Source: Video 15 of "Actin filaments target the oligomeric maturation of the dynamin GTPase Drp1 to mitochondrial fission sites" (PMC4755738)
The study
The authors follow Drp1, a GTPase needed for mitochondrial fission, in live human U2OS cells, and use purified proteins to test whether Drp1 and actin filaments interact directly.

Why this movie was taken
It belongs to the purified-protein part; there are no cells or mitochondria. Rabbit skeletal muscle actin (1 µM, 20% TAMRA-labelled) was polymerised for 10 min in a glass flow chamber, in buffer containing methyl cellulose. Then 2 µM GFP-tagged human Drp1, purified from yeast, was added. Imaging is by TIRF microscopy, which shows only a thin layer near the glass. It is a single panel; green is GFP-Drp1, and the actin channel is apparently not shown. Red, yellow/orange and blue arrows were added by the authors to mark events of interest. Images were taken every 2 s; the caption gives 46 frames (about 90 s), although the file holds more, many of them repeats. No clock is printed. Scale bar 2 µm.

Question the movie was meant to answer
When GFP-Drp1 is added to actin filaments, where is the green signal, and how do the labelled objects behave over time, alone and relative to one another?

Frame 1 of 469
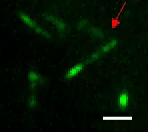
Drp1 is a dynamin-family GTPase that cycles between small soluble oligomers, mostly dimers and tetramers, and larger assemblies. In cells it forms rings around mitochondria, and GTP hydrolysis drives their constriction. Actin filaments promote fission too, but in a cell a direct effect of actin on Drp1 is hard to separate from effects of membrane, receptors and myosin. Here only purified actin filaments and GFP-Drp1 remain, with methyl cellulose crowding the filaments down toward the glass, so the test is whether Drp1 binds filaments by itself and whether it changes how they associate.

GFP-Drp1 is already concentrated on straight, micron-scale structures over a dark background, as expected if it decorates actin filaments, though without the actin channel that identity is inferred. Its density is uneven: the structure marked by the arrow, about 4 µm long, has a bright segment of roughly 1 µm at one end, a dim middle and an intermediate far end. The bright segment could hold more Drp1 per filament, or several filaments lying side by side; a single frame cannot decide. The fainter, blurred structures probably carry less Drp1, sit higher in the evanescent field, or are moving.

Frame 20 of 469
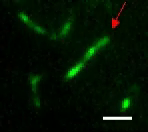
The arrowed filament has probably taken on a second filament alongside it within about 4 s, the kind of side-by-side association expected if Drp1 crosslinks actin. Its bright end stays anchored while the other half first blurs into a broad, faint patch, consistent with one or more loose filaments sweeping beside it. The patch then resolves into a single straight line whose formerly dim middle is now bright, at nearly the same overall length. The faint filaments that lay nearby are no longer at their earlier positions, so one may be the partner. Drp1 binding alone would not explain the blur, but a wobbling free end settling into the evanescent field could produce both changes. Methyl cellulose crowding also pushes filaments together, so Drp1's contribution is not isolated here.

Elsewhere, decorated filaments bend and reorient while keeping their label, and two near the top meet end to end at an angle without merging. GFP-Drp1 therefore remains on mobile filaments.

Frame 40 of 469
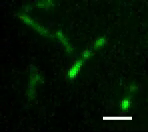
The arrowed assembly stays together but is less settled than it looked. Over about 4 s the bright middle patch first evens out into a continuous line. The far half then becomes discontinuous, leaving a short spot and an end piece separated by dark gaps, while the bright end persists and tilts slightly. The pieces remain nearly collinear, so the filament is probably flexing in and out of the evanescent field; a break, or uneven loss of Drp1 or of a partner filament, is also possible. The far half has now lost most of the GFP-Drp1 it had just gained, which leaves the docking of a second filament less certain. The docking is not ruled out: the middle still holds nearly twice its starting label, and the faint filament that lay near the tip has not reappeared.

Near the top, the short filament swings round by a large angle beside the end of its longer neighbour and now lies roughly in line with it, which suggests a flexible contact or a chance encounter rather than a stable side-by-side bundle. Both keep their GFP-Drp1 label as they move, as does the compact, nearly stationary assembly in the lower part of the field.

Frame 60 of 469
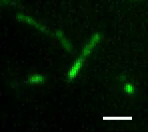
The arrowed filament is evidently still one assembly. Within about 4 s its separated pieces rejoin into a nearly straight line of almost unchanged length, about 3.5 µm. That favours a half that flexes out of the evanescent field and back over breakage. The GFP-Drp1-rich end stays brighter throughout, so it probably holds more Drp1 or more overlapping filaments, although a firmer hold near the glass could contribute.

The short filament near the top remains at the end of its longer neighbour, with a faint link between them and a kink that changes slightly. The contact is therefore lasting longer than a brief collision, but is still not side-by-side bundling.

To the left, a broad faint structure first becomes two patches, then one compact, brighter object about 1 µm long. Filaments may have coalesced, or one may have settled flat. The compact lower assembly, which I called nearly stationary, abruptly shifts about 1 µm in the last step, so it is not firmly fixed to the glass.

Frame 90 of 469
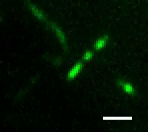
The arrowed assembly behaves as linked segments with uneven GFP-Drp1, and its far half has regained label. Within 2 s that half resolves again into a short spot and an end piece whose peak has nearly doubled. Its total signal rises by almost half, while the Drp1-rich end segment, already near the top of the display range, changes little. The gain lasts through the remaining 4 s, so a second filament lying along the far half, or further Drp1 binding there, again looks likely; the end settling flatter is also possible. The pieces stay nearly aligned as the far end tilts, so a dimmer actin filament probably connects them. In the same study's two-colour movie, Drp1 grows as patches along an actin filament that continues between them, so gaps in Drp1 need not be gaps in actin.

The pair near the top acts like a hinge: its bend sharpens, the shorter arm appears to fold back, then both form one smooth curve. They may be joined end to end, or be one flexible filament.

The compact object to the left fades into faint, extended pieces within about 4 s, so my suggestion of coalescence there looks wrong; transient settling fits better. The compact lower assembly pivots nearly in place and ends with a faint tail, suggesting a held, Drp1-rich part with a looser end.

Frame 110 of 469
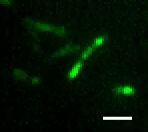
The arrowed assembly moves as a flexible chain, and this supports one continuous actin filament with uneven GFP-Drp1 over separate neighbouring pieces. In the first 2 s its far half swings to a steeper angle, bending at the junction with the bright segment, and a dim link fills the gap between the spot and the end piece. In the next 2 s it swings back nearly into line. The Drp1-rich segments keep their order while the weaker stretches bend, so these may be thinner, with fewer overlapping filaments.

The pair near the top first folds into a tight hairpin, then appears as two well-separated faint filaments. If these are the same two, their end contact was reversible, which weakens the single-filament reading; a newly arrived filament is possible. The lower one now points at the middle of the arrowed assembly, close by but not clearly attached.

The compact lower assembly pivots again around its Drp1-rich part, trailing the fainter tail, as expected if that part is held near the glass.

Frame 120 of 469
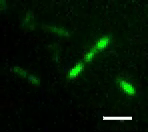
The arrowed assembly keeps its chain of GFP-Drp1-rich segments through this single 2 s step and straightens slightly, again as expected for one flexible filament or bundle. Its far end piece becomes longer and brighter and stays linked to the middle spot. More Drp1 or a newly overlapping filament could explain that, but so could the end lying flatter in the evanescent field.

The compact lower assembly shows how strong that last effect may be. It pivots by roughly 40° at nearly constant length, and its faint tail becomes almost as bright as the rest. The tail was therefore probably raised or moving, so I should not have taken its dimness as a sign of little Drp1.

The faint filament pointing at the arrowed assembly has left that position, with only a weak streak remaining farther away, so their closeness did not become a stable contact. To the left, two patches sharpen into a straight, dim filament about 2 µm long with a weak middle, more consistent with one filament settling than with two joining.

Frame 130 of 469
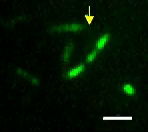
A loose, GFP-Drp1-decorated filament is probably diffusing toward the arrowed assembly, bringing a possible partner within reach. Within this 2 s step the upper filament, about 2 µm long, swings to a new angle and its leading end advances by roughly 1 µm. The authors' new arrow marks the space ahead of it, but more than 1 µm of dark gap remains, so no contact has formed. Thermal motion under methyl cellulose is enough to explain such a move.

The weak streak also returns, brighter and nearer the assembly's Drp1-rich end, so I was too quick to treat the earlier separation as final. It still does not clearly touch.

The assembly itself bends into a shallow arc while its three Drp1-rich segments keep their order, which further supports one flexible filament or bundle. The compact lower assembly shortens from about 1.3 to 0.8 µm and loses its tail; the tail probably tilted out of the evanescent field while the other end stayed held, although a piece detaching is possible.

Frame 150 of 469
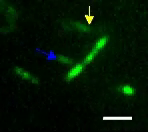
The short GFP-Drp1-decorated filament near the assembly's Drp1-rich end now appears to be sampling a contact with it. In 2 s it swings nearly parallel and very close to the assembly, blurred as if moving. In the next 2 s it turns crosswise, with its near end almost touching the assembly beside the bright segment. If this is one filament, that end stays within about 0.5 µm while the other sweeps widely, as expected for a weak end tether, perhaps through Drp1. Crowding and chance could also hold it there, and lying parallel did not lead to lasting side-by-side bundling.

The assembly straightens and its gaps largely fill in, again favouring one flexible filament or bundle. The upper filament's leading end edges closer to the assembly's far tip but stays clearly separate.

The compact lower assembly lengthens, then shows a faint tail again, so tilting explains the earlier shortening better than a piece detaching.

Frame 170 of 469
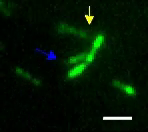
The short GFP-Drp1-decorated filament has now probably engaged the arrowed assembly, moving from near-contact toward side-by-side alignment. In the first 2 s it blurs into a faint patch beside the Drp1-rich end segment, as if swinging or lifted from the glass. In the next 2 s it resolves into a straight filament about 1.3 µm long, with one end meeting the assembly's middle spot and the rest lying about 20° off the end segment, a dark gap still between them. This shallow fork could precede zippering by Drp1 crosslinks, but crowding could also produce it. The touching end lies about 1 µm from its earlier position, so my idea of a fixed end tether looks weaker than sliding, or release and recontact.

The assembly bends at the middle spot, which may simply be a flexible junction. The upper filament first draws back, then lies closer to the far segment, still separated by roughly 0.5 µm. The compact lower assembly again extends its tail while its Drp1-rich part stays put.

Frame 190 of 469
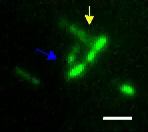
The upper GFP-Drp1-decorated filament has now reached the arrowed assembly, making its first apparent contact through its tip. Within 2 s it straightens to about 2.5 µm and its leading end meets the far segment nearly at a right angle. In the next 2 s it blurs but keeps a faint link to that segment, as if tethered by the tip while the rest fluctuates. Drp1 on either filament could provide such a link, but so could a chance overlap near the glass, and no side-by-side alignment has followed.

The short filament does the opposite of zippering: the end at the middle spot comes away and swings outward, leaving it crosswise to the Drp1-rich end segment. Its outer end hardly moves, so a weak hold there is plausible again, although a gap remains.

The assembly's far segment and middle spot become nearly continuous, while a dim gap opens beside the Drp1-rich end; flexing or redistributed overlap could explain this. The compact lower assembly loses its tail again, consistent with tilting.

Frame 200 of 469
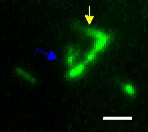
The upper filament now appears joined to the assembly's far tip, so its contact has lasted into a second image and become stronger. In this 2 s step its faint, tethered end becomes a bright arm continuous with the far segment, meeting it at a sharp bend of roughly 80°, while its outer part stays faint. The contact has moved from the side of that segment to its tip, by sliding or by release and recapture. The far segment also looks broader and brighter near the bend, as expected if the newcomer's end now overlaps it and GFP-Drp1 crosslinks the two. Settling flatter in the evanescent field could brighten the arm too, and most of it is not yet aligned side by side.

The short filament swings upright, pivoting about the end beside the Drp1-rich segment, and a faint link now spans the gap there. This favours a flexible hold at that end. The compact lower assembly only tilts again.

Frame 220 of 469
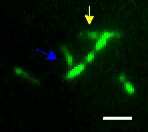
The upper filament stays captured at the assembly's far tip but is not rigidly fixed there, as expected if several weak, exchangeable Drp1 contacts hold it. In the first 2 s its arm folds closer to the far segment, to about 60°. In the next 2 s it lies across the tip, with a short faint piece projecting beyond it. It has probably slid past the contact, although that piece could be the assembly's own end bending. The far segment is now narrow again, so its earlier breadth was probably blur rather than evidence of overlap.

The short filament swings nearly parallel to the Drp1-rich end segment, then swings back outward by about 60°, while its near end stays beside that segment and now almost touches it. This strengthens the flexible-hinge reading, yet being parallel again did not lead to zippering. Thermal motion explains the swings; crowding could help maintain both contacts.

The compact lower assembly extends its tail again, with its Drp1-rich part still held.

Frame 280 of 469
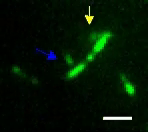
Both visiting filaments stay in contact with the assembly for these 12 s and swing much less than before, as expected if several Drp1 links now hold them, although crowding could also quiet them. The upper filament first lies straight across the far tip: the piece beyond the tip stays collinear with its arm for about 4 s, so it was probably the crossing filament and not the assembly's own bent end. That piece then flickers and fades, and the arm ends as a faint stub under 1 µm long against a still bright far segment. Part of the newcomer may have zippered alongside, but the far segment has not clearly thickened, so lifting out of the evanescent field remains equally plausible.

The short filament keeps its near end beside the Drp1-rich segment at an almost constant angle. Its visible length falls from about 1.4 to 0.7 µm and briefly recovers midway, which suggests a raised or fluctuating outer end more than shortening. The assembly's three Drp1-rich segments keep their order, and the lower assembly hardly moves.

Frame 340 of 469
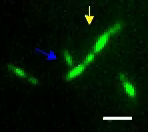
The upper filament has probably turned from a crosswise contact into side-by-side alignment with the arrowed assembly, the strongest sign so far of Drp1-linked bundling. For about 10 s it remains caught across the far tip, with faint, fluctuating arms on both sides. Those arms show that the earlier stub had lifted from the glass, not zippered. In the last 2 s the side arm vanishes, and a straight extension about 1 µm long appears beyond the tip, within roughly 20° of the assembly's axis. The missing part, probably 1 to 1.5 µm, could now overlap the far segment. A slow search followed by a fast swing fits a loose crosslink that lets more Drp1 contacts form once the filaments are nearly parallel. Crowding would favour the same alignment, and one image cannot show that it lasts.

The lower assembly may also be gaining a partner. About 4 s before the end, a faint filament over 1 µm long points at its middle for one image, then is gone. The assembly is then about a quarter brighter and slightly longer, but flattening onto the glass could do this too.

The short filament keeps its near end against the Drp1-rich segment without aligning. The left-hand filament roughly doubles in signal within one 2 s step and holds most of the gain; settling nearer the glass, more Drp1 or an overlapping filament could each explain that.

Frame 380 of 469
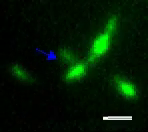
The side-by-side alignment has now lasted about 8 s, so the upper filament has probably been bundled into the assembly's far end and is no longer just passing through a parallel orientation. The part projecting beyond the tip straightens until it is almost collinear with the far segment, and no side arm returns. The bright far segment tapers into this dimmer end, as expected if two GFP-Drp1-decorated filaments overlap there and one continues alone. Several Drp1 crosslinks along an overlap would hold this better than the earlier single crossing contact, although crowding could help. The projecting end still flexes, bending by roughly 25° in the last 2 s without separating. The far segment's final broadening is not evidence of more overlap, because every object blurs together, probably through a focus shift.

The short filament keeps its near end beside the Drp1-rich segment and swings outward by about 20°, still hinged and not zippered. The filament to the left never joins.

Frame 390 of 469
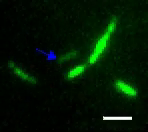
The bundled far half survives another 2 s step, so side-by-side alignment has now persisted for about 10 s. Everything sharpens together, supporting a focus shift in the previous image. The far segment is narrow again and runs smoothly from the middle spot into the dimmer projecting end, one gently curved line about 3.5 µm long. The recent bend has largely straightened, as expected if overlapping filaments, probably crosslinked by Drp1, move as a unit; crowding could still contribute.

The short filament behaves differently. It has swung to lie roughly parallel to the Drp1-rich end segment, but with a dark gap of nearly 1 µm and no visible link. Its contact has therefore probably released, and my hinge now looks like a long-lived but reversible hold; a connecting part lifted from the glass is also possible. Being roughly parallel is evidently not enough for bundling unless the filaments are close enough for Drp1 to bridge them.

The lower assembly has lost the dim, set-apart tail it had before the blur: it is now evenly bright along nearly 2 µm, with about 40% more label than some 6 s earlier. More Drp1 or an added filament would explain this, and so might the tail lying flat. The filament to the left remains separate.

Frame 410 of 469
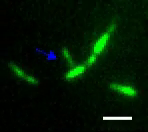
The short filament has come back to the Drp1-rich end segment, so its hold looks reversible and repeatable, as expected for a few weak Drp1 crosslinks that exchange. In the first 2 s it swings upright but stays separated by a dark gap. In the next 2 s it tilts the other way, about 1.2 µm long, and its lower end meets the segment at a steep angle. Release and recapture fits this best; a link that stayed attached but lay above the evanescent field cannot be excluded, and crowding keeps the partners close in either case. It still has not zippered.

The bundle in the far half has now lasted about 14 s. The assembly straightens, then bends again at the middle spot, yet the bright far segment and its dimmer projecting end move together with no side arm. This supports a stiffer, multiply crosslinked overlap joined by a more flexible stretch. The far segment's brief broadening narrows again, so it does not show further recruitment.

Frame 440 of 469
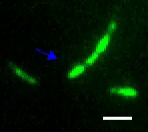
The short filament has probably folded down and zippered into the arrowed assembly, repeating the transition seen at the far end. For about 4 s it stays captured, with its lower end at or very near the Drp1-rich end segment and only a slight change in angle. Then, within one 2 s step, its 1.2 µm side arm vanishes. In the same step the middle stretch brightens and nearly bridges the gap to the end segment, as expected if the newcomer's GFP-Drp1 now overlaps it. A sustained contact followed by a fast swing again fits a loose crosslink that allows more Drp1 links once the filaments are nearly parallel. This is one image, however: the middle stretch has brightened before, and the filament could instead have detached or lifted out of the evanescent field. Crowding would also favour alignment.

The far bundle has now lasted about 20 s, while the assembly bends into a smooth arc. The left-hand filament, also decorated but never in contact, stays separate.

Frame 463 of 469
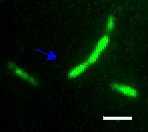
The short filament has probably stayed zippered into the arrowed assembly: its side arm remains absent for another 4 s, and no loose filament reappears nearby. In the first 2 s the middle stretch becomes continuous with the far segment. In the next 2 s the remaining narrow gap beside the end segment largely fills, leaving an almost unbroken GFP-Drp1-rich line about 4 µm long. The middle stretch now holds about twice the label it had just before the arm vanished, a gain similar to what the arm carried, while its neighbours have not clearly dimmed. That makes brief lifting, or mere evening-out of the label after a detachment, less likely; Drp1 crosslinks along the overlap would explain it. Newly bound Drp1 remains possible, the brightest parts are near the display limit, and crowding would also favour alignment.

The far bundle has now lasted about 24 s. Its dimmer projecting end first lengthens, then bends by roughly 25° across a dim gap, as expected if a thinner, flexible filament continues beyond the crosslinked overlap. That end could also be slipping or coming loose.

The lower assembly pivots and partly swings back, while the decorated left-hand filament stays alone: carrying Drp1 is not enough for bundling without contact.

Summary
Drp1 normally assembles around mitochondria and helps divide them. Here GFP-Drp1 meets only purified actin, and it marks straight, mobile structures that are probably filaments, singly or in bundles. Thermal motion brings them together under methyl cellulose crowding, and Drp1 bound to two filaments could crosslink them. Within the first 4 s a faint filament near the arrowed assembly's tip disappears and the label on the assembly's far half roughly doubles. That gain dips at 8–12 s, then returns and grows, so an early docking is likely but not certain. At about 36 s an upper filament touches the far half nearly at a right angle. It stays caught, sliding and pivoting, until about 68 s, when it swings into near alignment within 2 s and stays for about 24 s. A shorter filament repeatedly contacts the other end, apparently releases near 78 s, is recaptured by about 82 s, and loses its side arm at about 88 s, probably by zippering. By 92 s the assembly is an almost continuous, Drp1-rich line with a thinner, flexible extension.

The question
The movie answers the question partly. GFP-Drp1 lies along straight, filament-like objects from frame 1 and stays with them as they bend, rotate and drift. Several objects also gain label while the background stays level: the far half before the upper filament touches it (1–170), the left-hand filament, which stays apart (from 320), and the lower assembly (mostly 330–390), which a loose filament may have met near 64 s. More Drp1, added filaments or settling nearer the glass could each contribute. Together, two filaments appear to join the central assembly: the upper one from contact (180) to alignment (340) and persistence (to 463), the short one less certainly (410–463), with the middle stretch doubling in label as its arm vanishes. This fits Drp1 binding actin and bundling it. The study's two-colour movies show Drp1 on actin filaments and rising as two of them align; the yeast dynamin Vps1 also bundles actin (PMC4386032). However, actin is not shown here. Methyl cellulose alone can bundle actin at about 0.2% or more (PMC2443286), and with no Drp1-free or uncrowded comparison, bundling cannot be credited to Drp1 alone. Lifting out of the evanescent field can also mimic loss or gain.

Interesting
1. Capture seems to occur in two steps: a crossing contact lasting about 30 s, then alignment within 2 s. A few exchangeable Drp1 links may act as a hinge until near-parallel geometry permits many. In the study's two-colour bundling movie a filament likewise crosses first and lies alongside within about 8 s. I am moderately sure of the sequence, not of the cause. Two-colour filaments with and without Drp1, across crowding levels, would test it.

2. The short filament lay close and parallel several times before it apparently zippered. Spacing, filament polarity or too little bound Drp1 could have blocked it. My confidence is low. Polarity-marked filaments and a Drp1 titration would separate these.

3. GFP-Drp1 is patchy along the early assembly, with segments that keep their order, and becomes more even later. In the two-colour movie such patches grow along a continuous actin filament, so cooperative Drp1 clusters could suffice here, though overlaps may add to them. I am fairly sure of the patchiness, unsure of its origin. Simultaneous actin imaging, single-molecule GFP counting and oligomerisation mutants would help.

